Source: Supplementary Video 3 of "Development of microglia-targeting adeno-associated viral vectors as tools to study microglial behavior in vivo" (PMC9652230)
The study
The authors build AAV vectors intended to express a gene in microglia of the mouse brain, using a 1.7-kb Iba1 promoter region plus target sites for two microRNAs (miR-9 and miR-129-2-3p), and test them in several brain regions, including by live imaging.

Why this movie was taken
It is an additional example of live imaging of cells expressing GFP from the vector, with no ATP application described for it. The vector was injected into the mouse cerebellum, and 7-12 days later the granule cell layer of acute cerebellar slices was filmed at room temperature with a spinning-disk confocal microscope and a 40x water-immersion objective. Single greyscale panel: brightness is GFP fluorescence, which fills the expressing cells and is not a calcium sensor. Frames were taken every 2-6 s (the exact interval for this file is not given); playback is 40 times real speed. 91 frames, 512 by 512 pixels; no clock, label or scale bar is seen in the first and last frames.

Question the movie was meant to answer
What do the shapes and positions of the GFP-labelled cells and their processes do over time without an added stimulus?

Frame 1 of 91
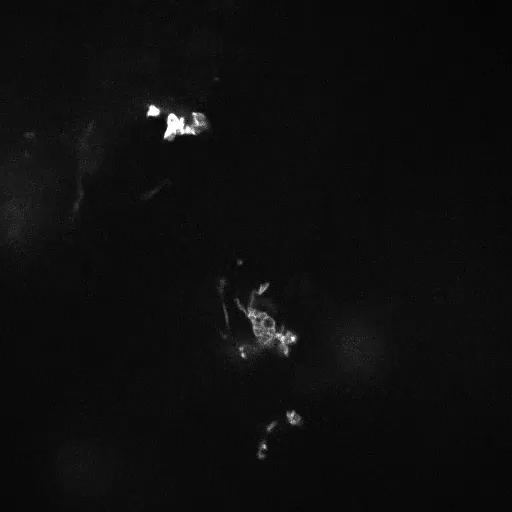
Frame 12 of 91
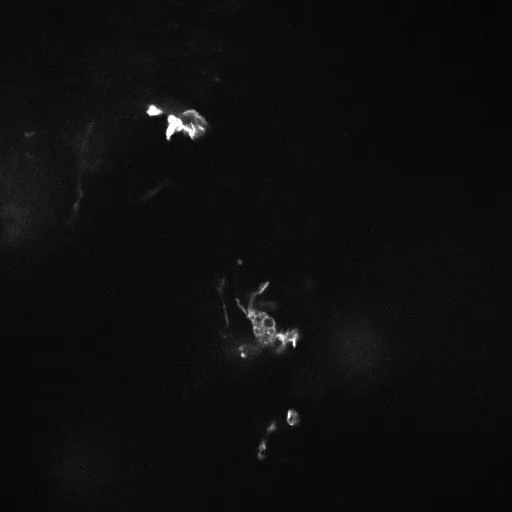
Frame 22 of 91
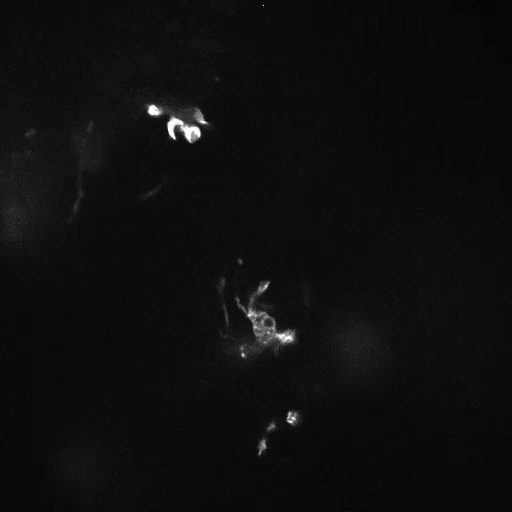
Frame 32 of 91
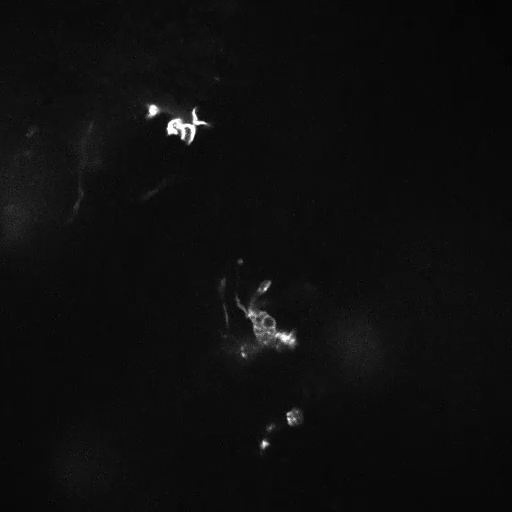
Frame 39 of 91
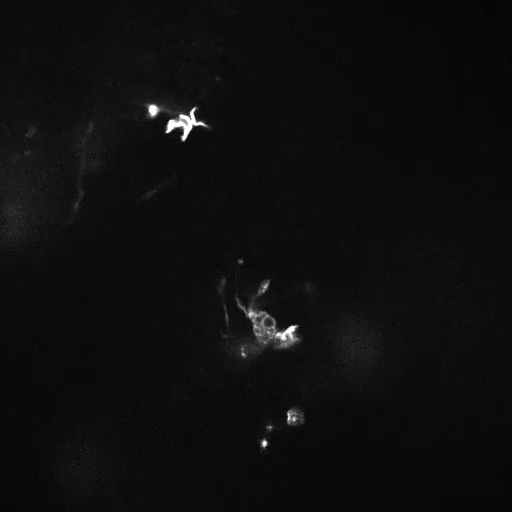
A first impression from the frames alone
Fast refolding is confined to one necked lobe while the rest of the same cell stays almost still. Seen: the lobe changes form in nearly every sampled frame (compact, pointed, crumpled, fan, blade, veil). The body and thin processes barely move, and the narrow neck stays in place. This differs from the textbook surveying microglia, which extend and retract many fine branches. Inference: actin assembly or its upstream lipid and Rac signals may be trapped in one compartment, with the neck as a possible boundary. Slicing or an amoeboid-like state could also produce it.

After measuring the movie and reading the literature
Microglial ends refold while the cell body stays
In one microglial cell in a brain slice, a lobe on a short stalk keeps refolding while the cell body and two thin processes hardly change, but a second end of the same cell also changes and the activity rises gradually along the stalk, so this looks like ordinary motility at process ends and gives no sign of a sealed-off compartment.

The contrast is real, but it comes from one cell in one plane, and the causal part cannot be tested with a GFP fill. No connected, unstimulated cell in the other movies repeats it strongly (0 of 1).

In the central cell of Supplementary Video 3, the lobe beside the body refolds throughout. At a lag of 5 frames its dissimilarity is 0.162, against 0.012 for the soma, 0.030 for the neck and 0.009-0.048 for two thin processes. The contrast holds in both halves of the movie. Drift is under one pixel, soma brightness and sharpness are steady, and dimming the lobe does not remove it.

Two measurements go against a special sealed lobe. First, a club-ended process of the same cell also changes. While it is in plane (frames 1-48) it scores 0.084 at lag 5 and 0.292 at lag 30, below the lobe (0.140, 0.331) but well above the soma (0.013, 0.053). Its larger later change is mostly loss from the plane and says little about ruffling. Second, change along the axis from soma to lobe rises gradually, from 0.054 to 0.152 through the neck and on to 0.619 near the outer lobe, with no step at the neck. Blur would soften an edge, but not over that distance.

Elsewhere in the field, a ball-shaped end and the bright upper cell change as fast as the lobe. After ATP, bodies are quieter than ends in 2 of 2 measured cells (Videos 4 and 5). In Video 2, without ATP, ruffling ends lie near a vacuolated soma but the link is unproven, and a connected cell has a weakly active tip. So ends vary, as the authors say of cells; their Fig. 7d legend notes static compartments around one moving process.

I favour ordinary end-localised lamellar or cup-like protrusion. Dark round inclusions in the soma suggest a reactive or phagocytic cell, by inference only; nothing is seen being engulfed. The nearest paper opened is PMC7250868, in which slice microglia repeatedly extend processes ending in phagocytic cups, also in control tissue. What is left as new is small: one lobe that refolds for the whole movie without advancing or withdrawing.

Focus remains a partial concern. Lobe and club intensities are anticorrelated (r = -0.50), and the lower-left spots lose sharpness over time, so part of the apparent change may be movement in z. Actin, Rac or lipid confinement is neither shown nor needed. Volumes with an actin reporter would decide it.

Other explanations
1. Actin, Rac or lipid signal trapped behind the neck: about 0.05. For: the neck is narrow and fixed; the lobe is the most active in-plane part of the cell. Against: change rises gradually with no step at the neck, and a second end is active. Untested: exchange through the neck; GFP fill reports no signal.

2. Focus or tilt as the whole account: about 0.07; as a contributor, likely. For: one plane; the club fades in and out and most of its late change is that; lobe and club mean intensities are anticorrelated (r = -0.50) and club intensity correlates with soma sharpness (r = -0.62). The lower-left spots lose sharpness from 0.237 to 0.136, so some parts do shift in z or shape. Against: soma sharpness and intensity are steady, and lobe folds change in plane in consecutive frames. Volumes are needed; none exist.

3. Amoeboid transition or migration led by the lobe: about 0.1. Against: soma moves under 1 px and its area stays 526-581 px. Too short to exclude a slow transition.

4. Dying or blebbing cell: about 0.05. Against: soma GFP steady and blade-like folds. No viability dye.

5. Thin processes look still only because faint: rejected for the two measured; processes outside the plane untested.

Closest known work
PMC7250868 (opened), nearest: two-photon imaging of microglia in acute spinal cord slices. Same: processes ending in cups repeatedly extend and retract, also in control cells, more often after axotomy (15.0 per cell), lasting 5.6-8.5 min; phagosome-filled bodies. Differs: spinal cord, axotomy, volumes about every minute, cups retract; no lobe-neck-soma comparison in the passages read. Left as new: one cerebellar cell whose lobe refolds for the whole movie without advancing or withdrawing.

PMC4634193 (opened): basal tip velocity in acute hippocampal slices, preserved in activated microglia. No ruffled lobe in the passages read.

PMC5783715 (opened): no match for ruffle, lamellipod, bulbous or cup terms.

PMC6427835 (abstract opening only): filopodia and lamellipodia extend and retract in microglial phagocytosis.

PMC11604457 (abstract only): acute slicing changes microglial form and function within 4 h.

PMC10198441, PMC10930603 (seen in search only): cerebellar microglia, not read.

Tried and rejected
The bright-cell and faint-process ROIs in a check were misplaced and replaced in a check. My first reading that the club changes 'at least as much' as the lobe was rejected: split by epoch, it changes less while in plane. Drift, bleaching and brightness mismatch were rejected as causes of the lobe/soma contrast; focus is only partly excluded. No speeds are given because the interval is unknown. Searches found no closer paper than PMC7250868; that is weak evidence of absence.

